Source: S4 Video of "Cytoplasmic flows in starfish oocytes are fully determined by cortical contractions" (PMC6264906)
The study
The authors combine live imaging, image analysis and hydrodynamic modelling to study how cell shape changes and cytoplasmic flows relate during the first meiotic surface contraction wave in oocytes of the bat star Patiria miniata.

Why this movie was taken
It provides the experimental flow measurement. A single maturing oocyte (about 180 µm across; no inhibitor treatment is mentioned) is filmed by transmission light microscopy in an imaging chamber at 21 °C, in a slice chosen to contain the animal-vegetal axis. The poles are not labelled in the frames. There is no fluorescent marker; natural yolk particles (1-2 µm) give the contrast. Red arrows are local flow velocities from particle image velocimetry (spatial resolution about 10 µm); the reference arrow is 0.20 µm/s. Arrows can be unreliable where contrast is low. Single panel, 202 frames, printed clock 0 to 16 min (about 5 s per movie frame; original acquisition 1 frame/s). Scale bar 25 µm.

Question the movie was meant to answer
How does the cytoplasm move, in direction, speed and pattern over time, and how does the cell outline change meanwhile?

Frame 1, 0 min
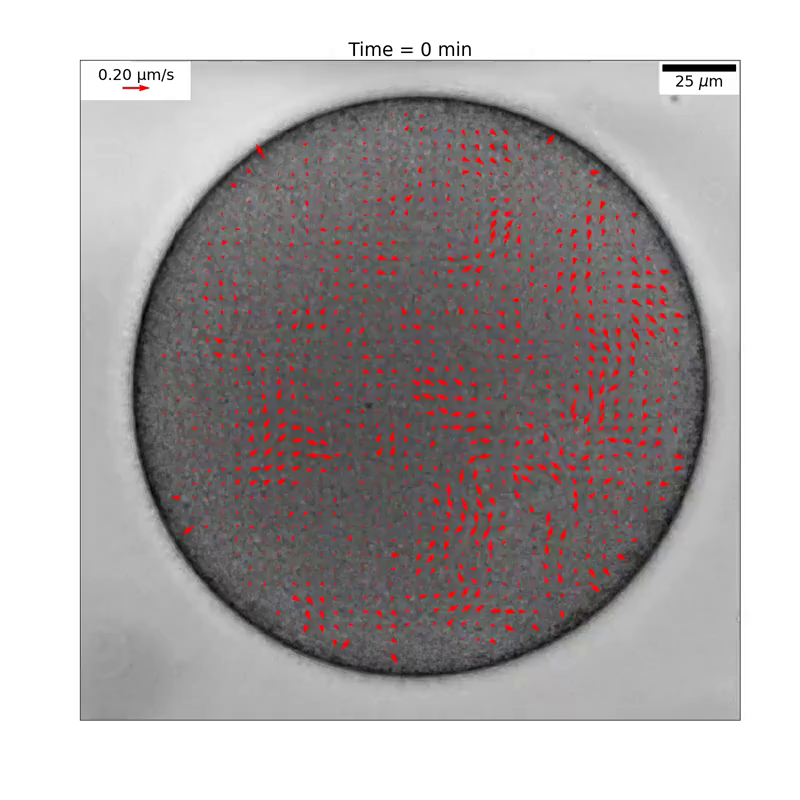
The oocyte is a single large cell packed with yolk and bounded by a thin contractile cortex of actin and myosin II under the membrane. No germinal vesicle is visible in this slice, which fits a maturing oocyte whose nucleus has already broken down. From other work on starfish, Cdk1-cyclin B is high in meiosis I and holds back the Rho activator Ect2. As Cdk1 activity falls, in a gradient left by the nucleus near the animal pole, a band of active Rho and actomyosin contraction sweeps from the vegetal to the animal pole, shortly before the first polar body forms. At this scale and speed inertia is negligible, so the viscous cytoplasm should move only while something drives it. The experiment asks how the interior moves as the cortex deforms, with yolk particles as natural tracers.

For now the oocyte appears to be at rest, before the wave. Its outline is smooth and nearly circular, with no flattening or bulge, so cortical tension is probably close to uniform. The yolk shows only weak, patchy motion, mostly well below 0.2 µm/s. Neighbouring patches point different ways and no stream spans the cell. These patches may be small local movements or measurement noise, and they do not yet reveal the animal-vegetal axis.

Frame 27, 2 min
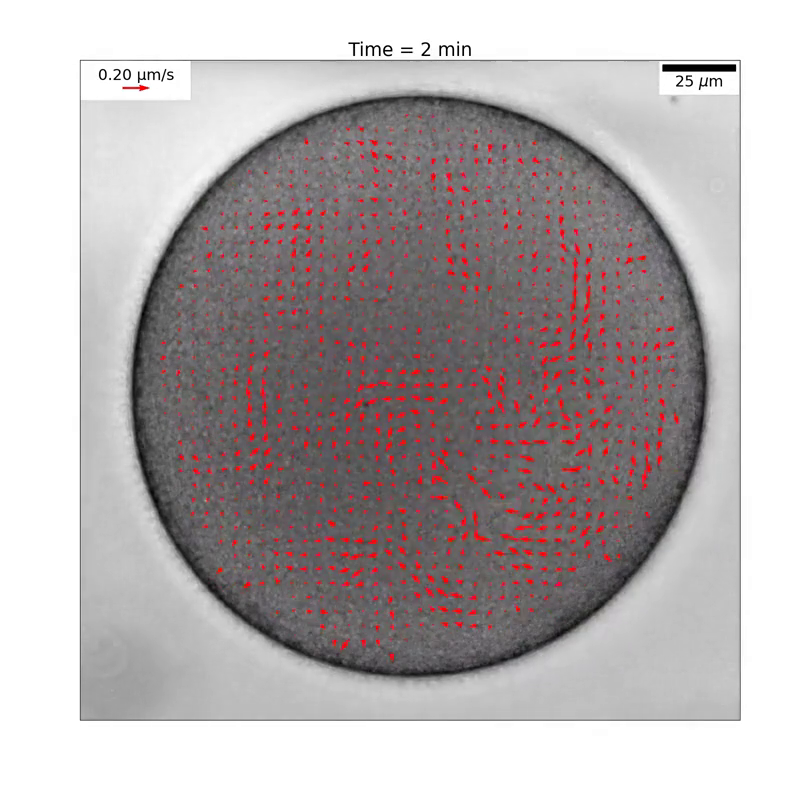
The oocyte is still in its quiet phase. Its outline keeps the same near-circular shape, so nothing suggests that a contraction band has begun to squeeze one side. The yolk still moves in small patches, mostly at or below about 0.1 µm/s, and their directions change within tens of seconds. A dark inclusion near the cell centre stays within a micrometre or two of its starting place, so no sustained stream carries the central cytoplasm.

The patches are not evenly spread, which refines the earlier note: stronger, swirling vectors keep returning to one off-centre region between the cell centre and the cortex, though their pattern never settles. This could be cytoplasm mixed with former nuclear contents, or stirring by microtubules and motors around the meiotic spindle, which would hint at the animal side. Sparse yolk there could equally make the velocity estimates noisy, so the axis remains unproven.

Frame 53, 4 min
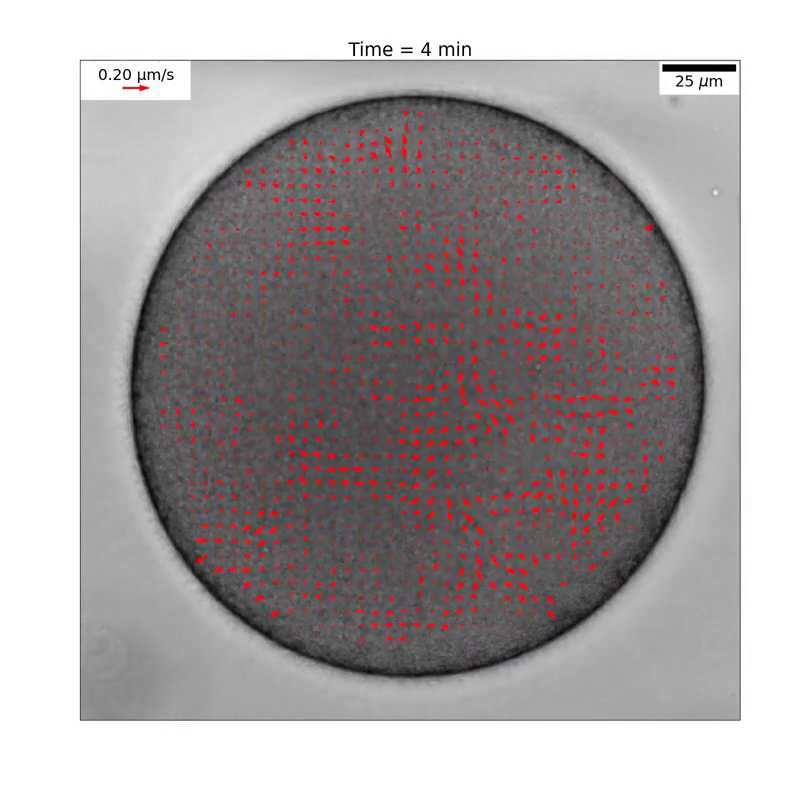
The oocyte is still waiting: neither a contraction wave nor a cell-wide stream has begun. Its outline keeps nearly the same round shape, so any change in cortical tension is still too small or too uniform to deform the cell. This would fit Cdk1-cyclin B still restraining Rho, though the movie does not report either activity.

The yolk vectors keep reversing and regrouping, and the off-centre region stays busy without forming a lasting vortex. A steady 0.1 µm/s flow would carry material about 12 µm in two minutes, yet the dark inclusion near the centre moves only about a micrometre; it dims, probably by a small focus change, but can still be followed. Around it, at least, the motion is not adding up to transport, which favours brief jostling or measurement noise. The off-centre activity is therefore still weak evidence for the spindle or the animal pole.

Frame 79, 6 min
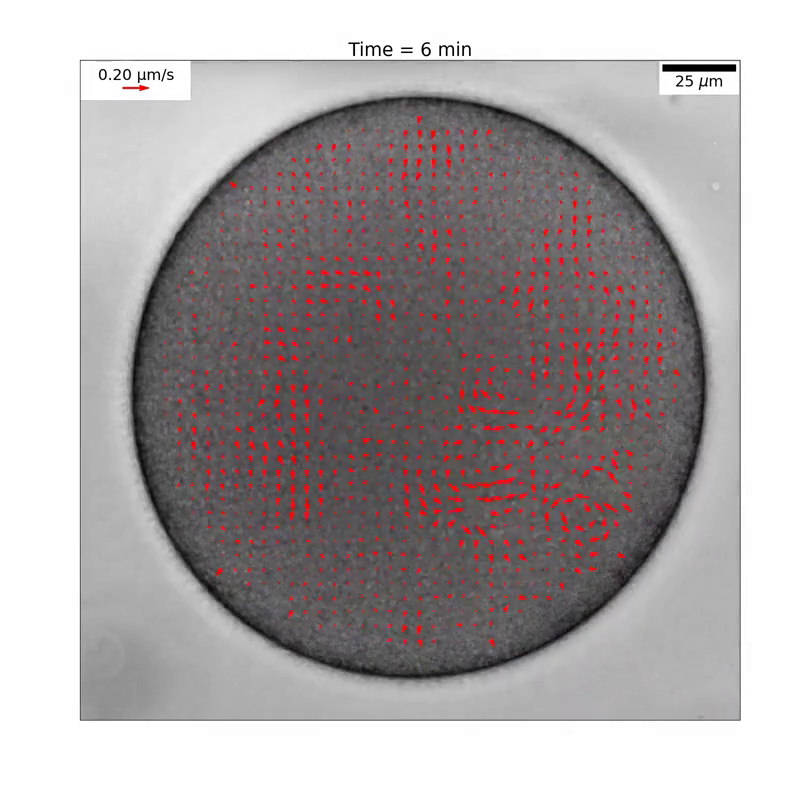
The oocyte may be taking the first, very slow step into its contraction wave, although no stream is visible yet. Its outline is still round, but over the last 45 s or so the cortex opposite the restless region has crept inward by about a micrometre and the cortex beside that region has moved out by about half as much, leaving the cell slightly shorter along this line. All the yolk shifts the same way at only about 0.02 µm/s, too slowly to stand out among the scattered vectors. A weak early contraction of the far cortex would do this; a slight drift of the whole cell accounts for part of it.

The off-centre cytoplasm remains the most restless part. Partway through, its yolk vectors line up in an arc like part of a vortex, but within about 25 seconds the arc breaks up and other directions replace it. Even at 0.15 µm/s, such a burst would carry yolk only about 4 µm. The region's recurrence over minutes makes purely random error less likely, but not a steady bias from its smoother, yolk-poor texture. Mixing of former nuclear contents or spindle-linked motors remains a guess.

Longer aligned patches on both flanks are too recent to count as a cell-wide flow.

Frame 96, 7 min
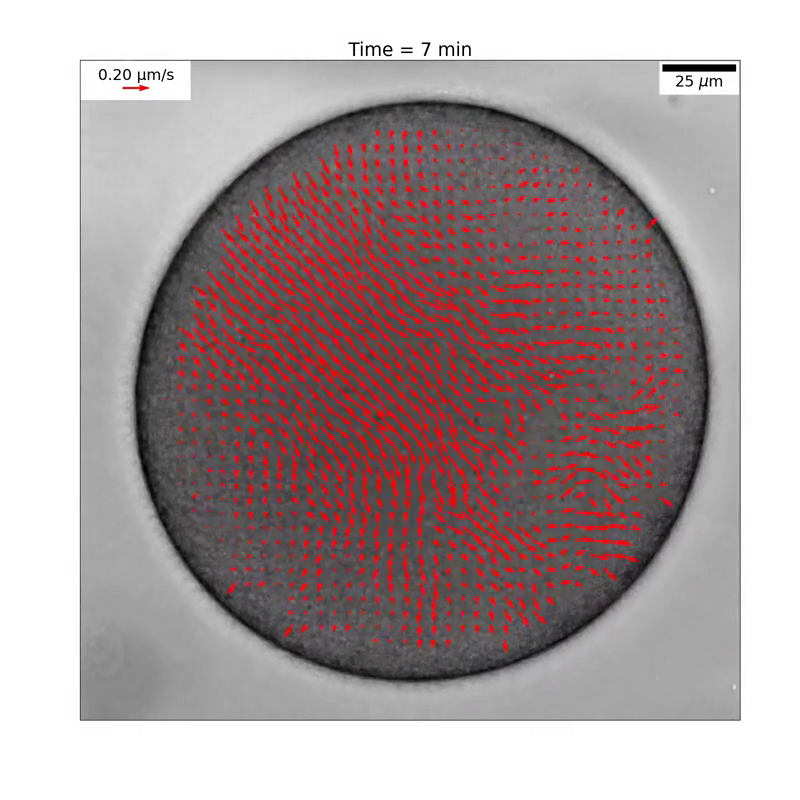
The contraction wave has probably begun: the oocyte has switched from small, disordered yolk movements to a stream across most of the cell. Most of this build-up takes only about the last 30-40 s. The cortex opposite the yolk-poor region flattens slightly and has moved inward by about 3 µm since 6 min, nearly 2 µm of it in the last 30 s. Beneath it yolk streams away at up to about 0.2-0.25 µm/s, fanning out and slowing beyond the cell centre. The far cortex moves outward by 1.5-2 µm. The cell as a whole therefore shifts about 2 µm, at about 0.07 µm/s by now, but the core runs three times faster and the flanks slower than this, so the flow is not drift alone.

The likely driver is a band of Rho-activated actomyosin at the vegetal cortex, released as Cdk1 activity falls. Its tension would raise local pressure and push the nearly incompressible cytoplasm toward the softer animal side. The axis, previously unproven, now has support: the restless, yolk-poor region probably lies toward the animal pole. It still disturbs the vectors, so its local pattern remains uncertain.

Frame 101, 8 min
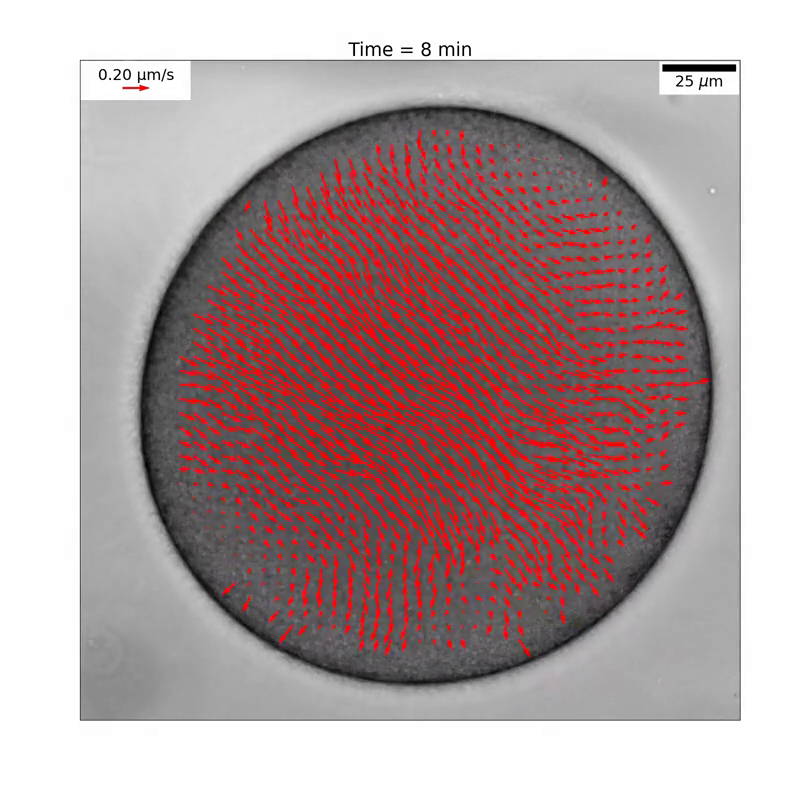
The vegetal contraction is probably strengthening, and the oocyte's cytoplasm is now moving as one broad stream. In about 25 s, the cortex at the presumed vegetal side retreats by roughly 3 µm while the opposite cortex advances by about 1.5 µm, so the cell shortens along this axis and widens slightly across it. Yolk through the centre reaches about 0.25 µm/s, and the coherent flow extends into the yolk-poor region, where vectors were disordered, before spreading outward beneath the presumed animal cortex.

Part of this motion is whole-cell displacement, since the outline's midpoint shifts by a little over 2 µm (near 0.1 µm/s). The core moves more than twice as fast as that and the flanks at only about 0.02-0.07 µm/s, so relative to the cell yolk runs forward centrally and backward at the sides. This is what contraction of a nearly incompressible interior should produce, although Rho and myosin are not visible.

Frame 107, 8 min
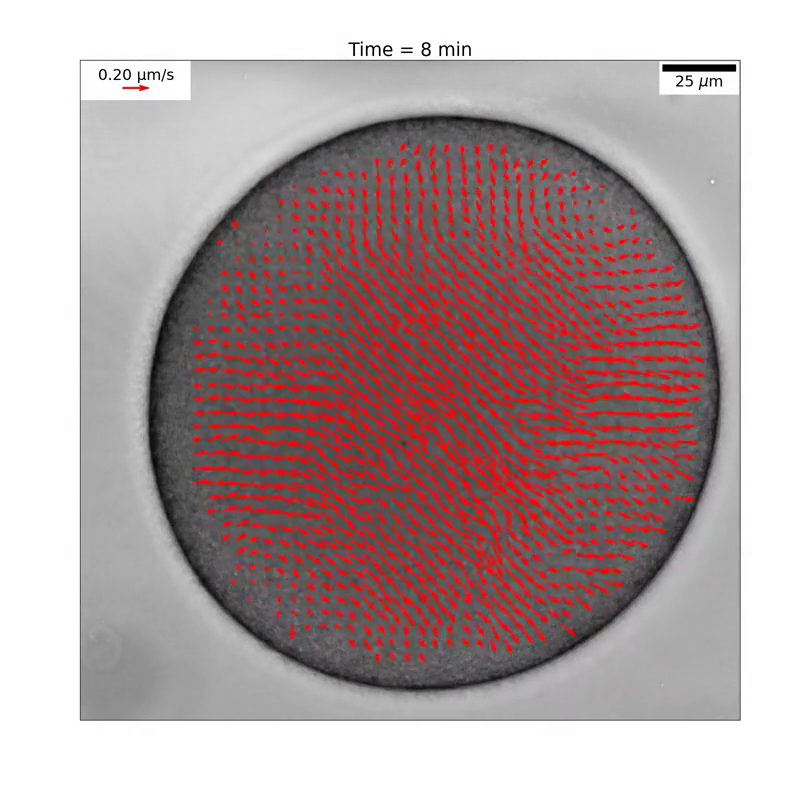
The contraction band has probably left the vegetal pole and now squeezes the shoulders of the vegetal half. Over about 30 s the yolk just under the presumed vegetal cortex slows from a strong stream to well below 0.1 µm/s. On either side of it, the yolk turns to run inward from the cortex and converges on the central stream. The vegetal side retreats by about 3 µm and the animal side advances by about 2.5 µm, so the slightly shortened cell now moves more than it changes length.

The core still moves at about 0.2-0.25 µm/s, and a dark particle near the centre is carried about 7 µm in 30 s, so this is real transport, unlike in the quiet phase. The flow fans out beneath the animal cortex, although vectors in the yolk-poor region still flicker.

The whole cell is displaced at about 0.1 µm/s, so the vegetal yolk now lags behind it. Relative to the cell, this yolk drifts back toward its pole, as expected if the cortex there is relaxing behind the Rho-actomyosin band, which this movie cannot show directly.

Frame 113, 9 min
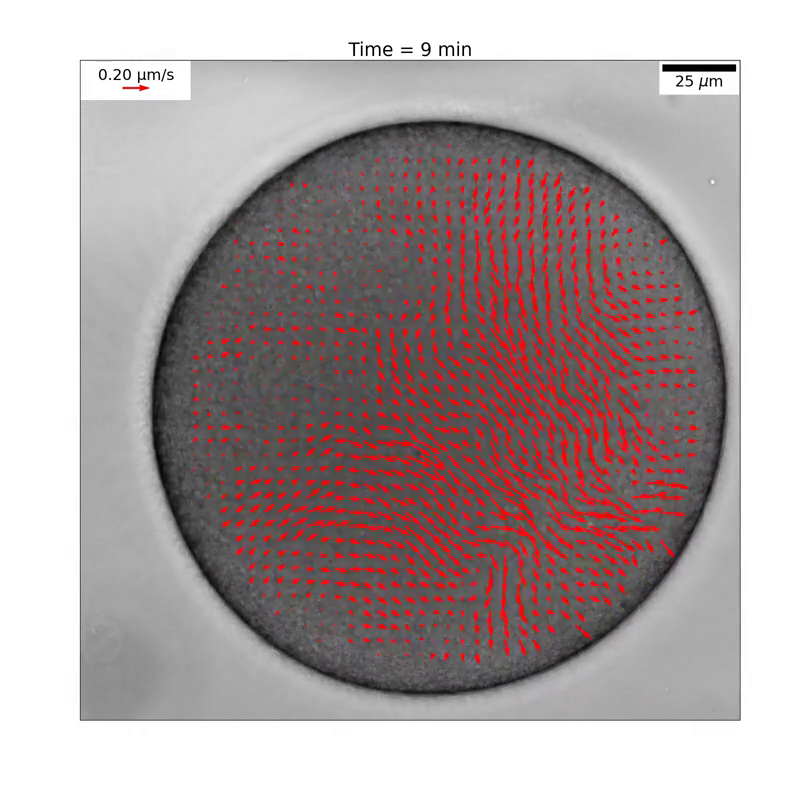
The contraction band has probably swept on to about the equator, since the zone where yolk is pushed inward has moved toward the presumed animal pole on both flanks. Over about 30 s these inflow zones shift by roughly 25-30 µm along the cortex. That implies a wave near 1 µm/s, several times faster than the yolk, so what travels is a zone of contraction rather than a piece of material. The cell's waist, widened until now, begins to narrow by about 2-3 µm. The matched advance on both flanks strengthens the proposed axis.

Behind the band, most of the vegetal half is now nearly still. The whole outline shifts by about 2-2.5 µm toward the animal side, so relative to the cell this yolk drifts backward, as expected if the cortex there relaxes. The remaining flow is confined to the middle and animal half and is weakening: a dark particle near the centre still moves about 5 µm, but the stream has fallen from about 0.2 to about 0.1-0.15 µm/s. Vectors in the yolk-poor region remain erratic. Rho and myosin activity are inferred, not seen.

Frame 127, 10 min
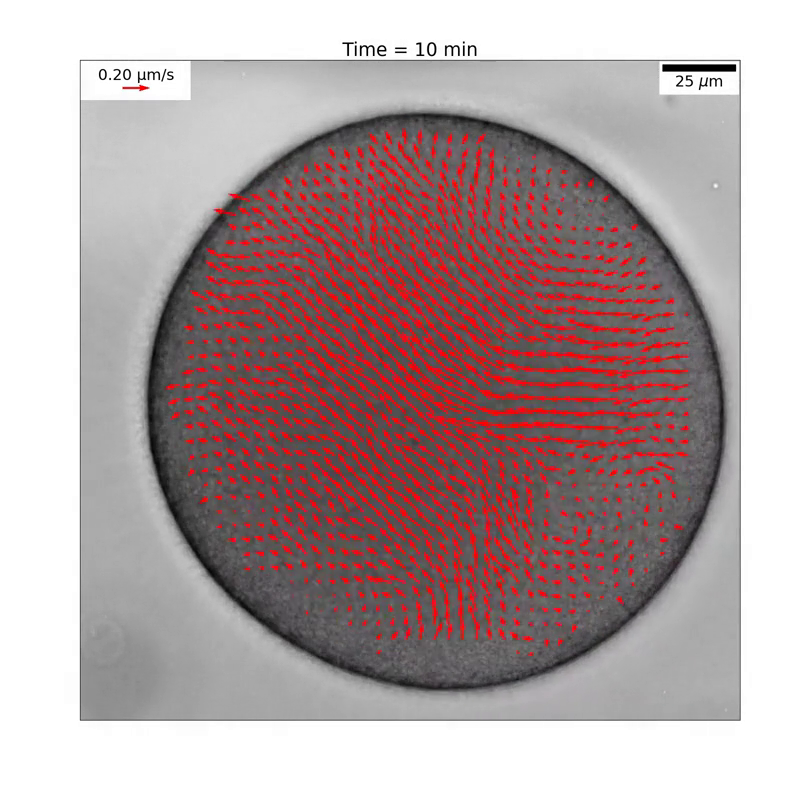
The oocyte's cytoplasmic stream has reversed: yolk now runs from the animal toward the vegetal side. This is probably because the contraction band has crossed the equator and is squeezing the animal half. The old stream fades within about 20-30 s, stalls mid-cell as the inflow zones cross the equator, and the reverse flow appears first in the vegetal half. It then spans the core at 0.2-0.25 µm/s, carrying a dark central particle back by roughly 6 µm.

The band also changes the cell's shape. Its waist narrows by about 7 µm and the cell lengthens by 4-5 µm along the animal-vegetal axis, becoming longer than wide. The vegetal cortex advances about 3 µm, while the animal cortex is first pushed out by another 1.5-2 µm and then stops. Both poles thus appear to yield while the belt between them contracts.

The inflow zones have moved to the animal-side flanks, in step, at about 1 µm/s. From there yolk converges on the axis and fans out beneath the vegetal cortex. Whole-cell return accounts for only part of this flow. Without inertia, the flow flips as the band passes. The yolk-poor region stays weak and erratic.

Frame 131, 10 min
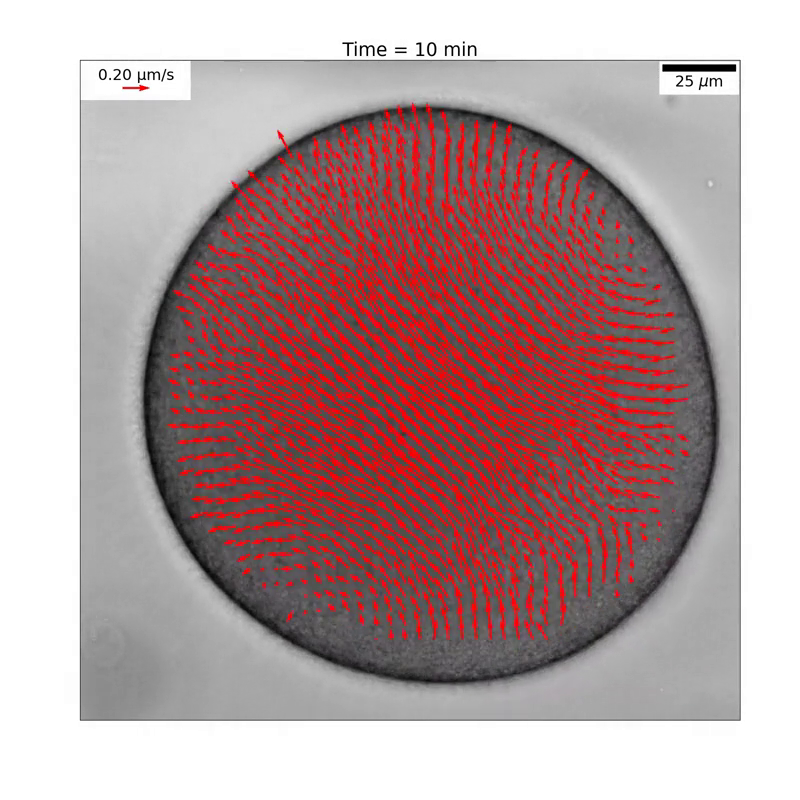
The contraction band is probably closing on the animal pole, and the vegetal-ward stream is strengthening and now fills most of the oocyte. Over about 20 s, the inflow zones move further along both animal-side flanks, and yolk drains inward from beneath the cortex there. Behind them, yolk near the former mid-cell flanks now spreads outward and fans toward the vegetal cortex, as expected if the cortex has relaxed there.

A dark particle near the centre moves about 6 µm (0.3 µm/s). Whole-cell return accounts for a little over a third of that, so the yolk moves vegetally relative to the cell. The vegetal cortex advances about 2 µm but the animal cortex retreats only about 1 µm. The cell therefore stays elongated along its axis, and the animal end becomes more sharply curved, as if the contracting belt around it were pinching it into a broad, blunt tip.

The yolk-poor region, erratic until moments ago, now largely joins the stream. Contraction nearby may have raised its flow above the local noise or stirring, but this alignment is too recent to call lasting. The animal cortex shows no polar-body bulge yet.

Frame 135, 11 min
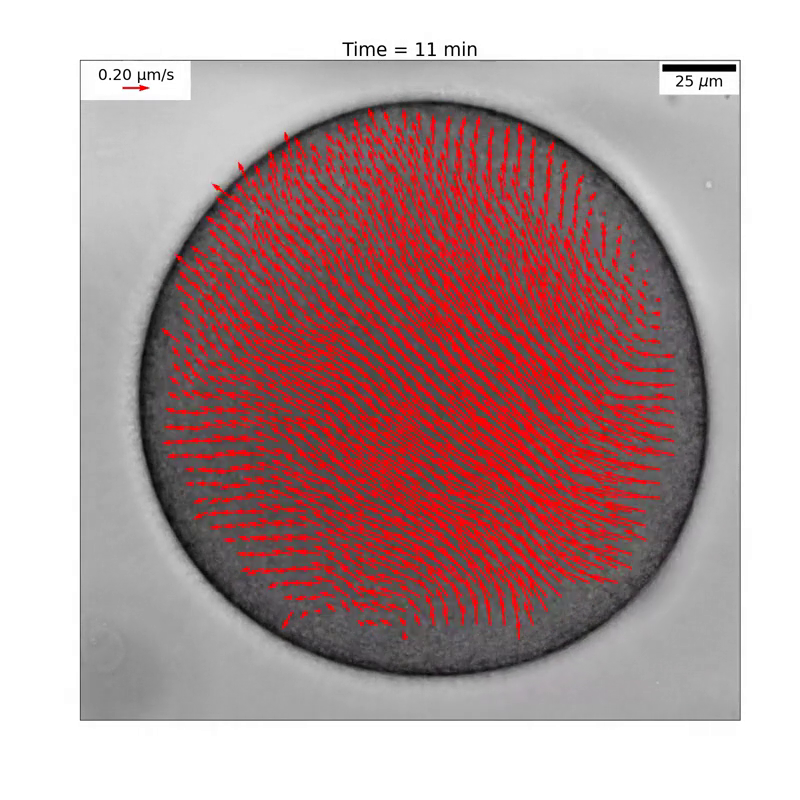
The contraction band has probably reached the animal pole. The inflow zones that had been climbing the two flanks have merged there, and within about 20 s the yolk beneath the animal cortex changes from weak, mixed motion to one strong stream toward the vegetal side. Contraction closing on the pole from all around would push cytoplasm straight back along the axis, mirroring the vegetal start of the wave. Behind it, the slow zones where yolk stops flowing inward have also moved animal-ward on both flanks, as expected if the cortex there is relaxing.

A dark central particle moves almost 7 µm in 20 s (about 0.35 µm/s), and yolk in the animal half exceeds 0.4 µm/s, the fastest transport yet. The cell itself returns about 3 µm toward its vegetal side in 20 s (0.15 µm/s), so well over half of this is true flow within it. The yolk-poor region's alignment, which was uncertain, now holds and extends through it. The cell is still slightly elongated along the axis, and its animal end is now most sharply curved, but this is a broad tip tens of micrometres wide, not a polar-body bulge.

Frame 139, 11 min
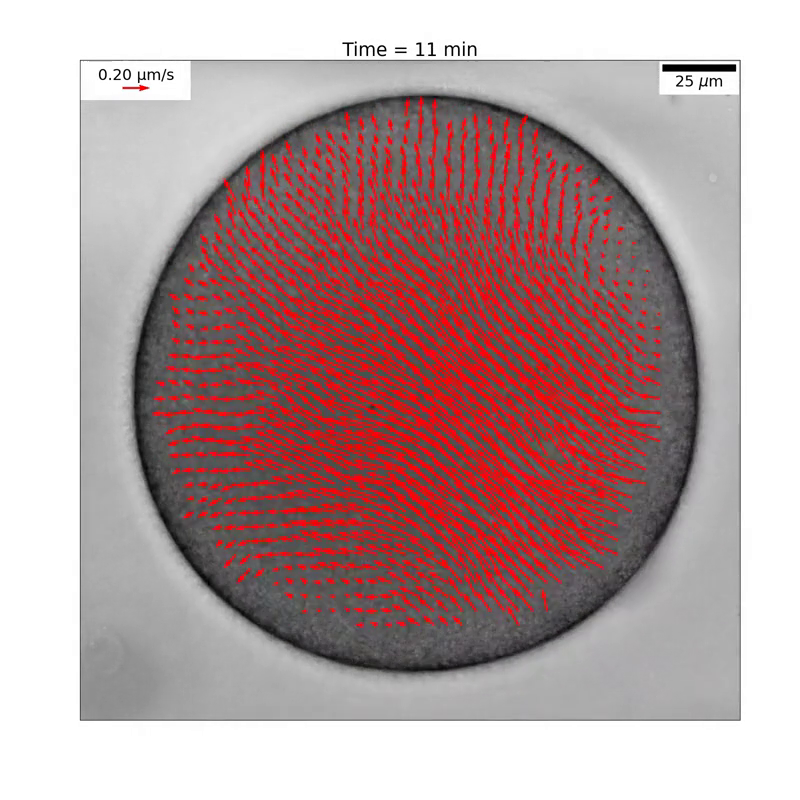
The oocyte is probably at, or close to, the peak of the animal-pole phase of its wave, with contraction now concentrated in a smaller cap around that pole. Over about 20 s, yolk keeps draining strongly from beneath the animal cortex, at up to about 0.45 µm/s in the animal half. The inflow zone narrows as the slow zones on both flanks creep animal-ward, as expected if cortex relaxes just behind the contracting band.

The animal side now retreats by 5-6 µm while the vegetal side advances by only about 2 µm. The cell therefore loses its elongation, and its animal tip starts to be pulled flat. A dark central particle moves about 6 µm in 20 s (0.3 µm/s), no faster than before, and about half of this is whole-cell return. The flanks move vegetally more slowly than the cell, so relative to it their yolk runs animal-ward, closing the circulation, while vegetal yolk still fans out into what is presumably softer cortex.

The yolk-poor region stays aligned with the stream. No polar-body bulge is visible.

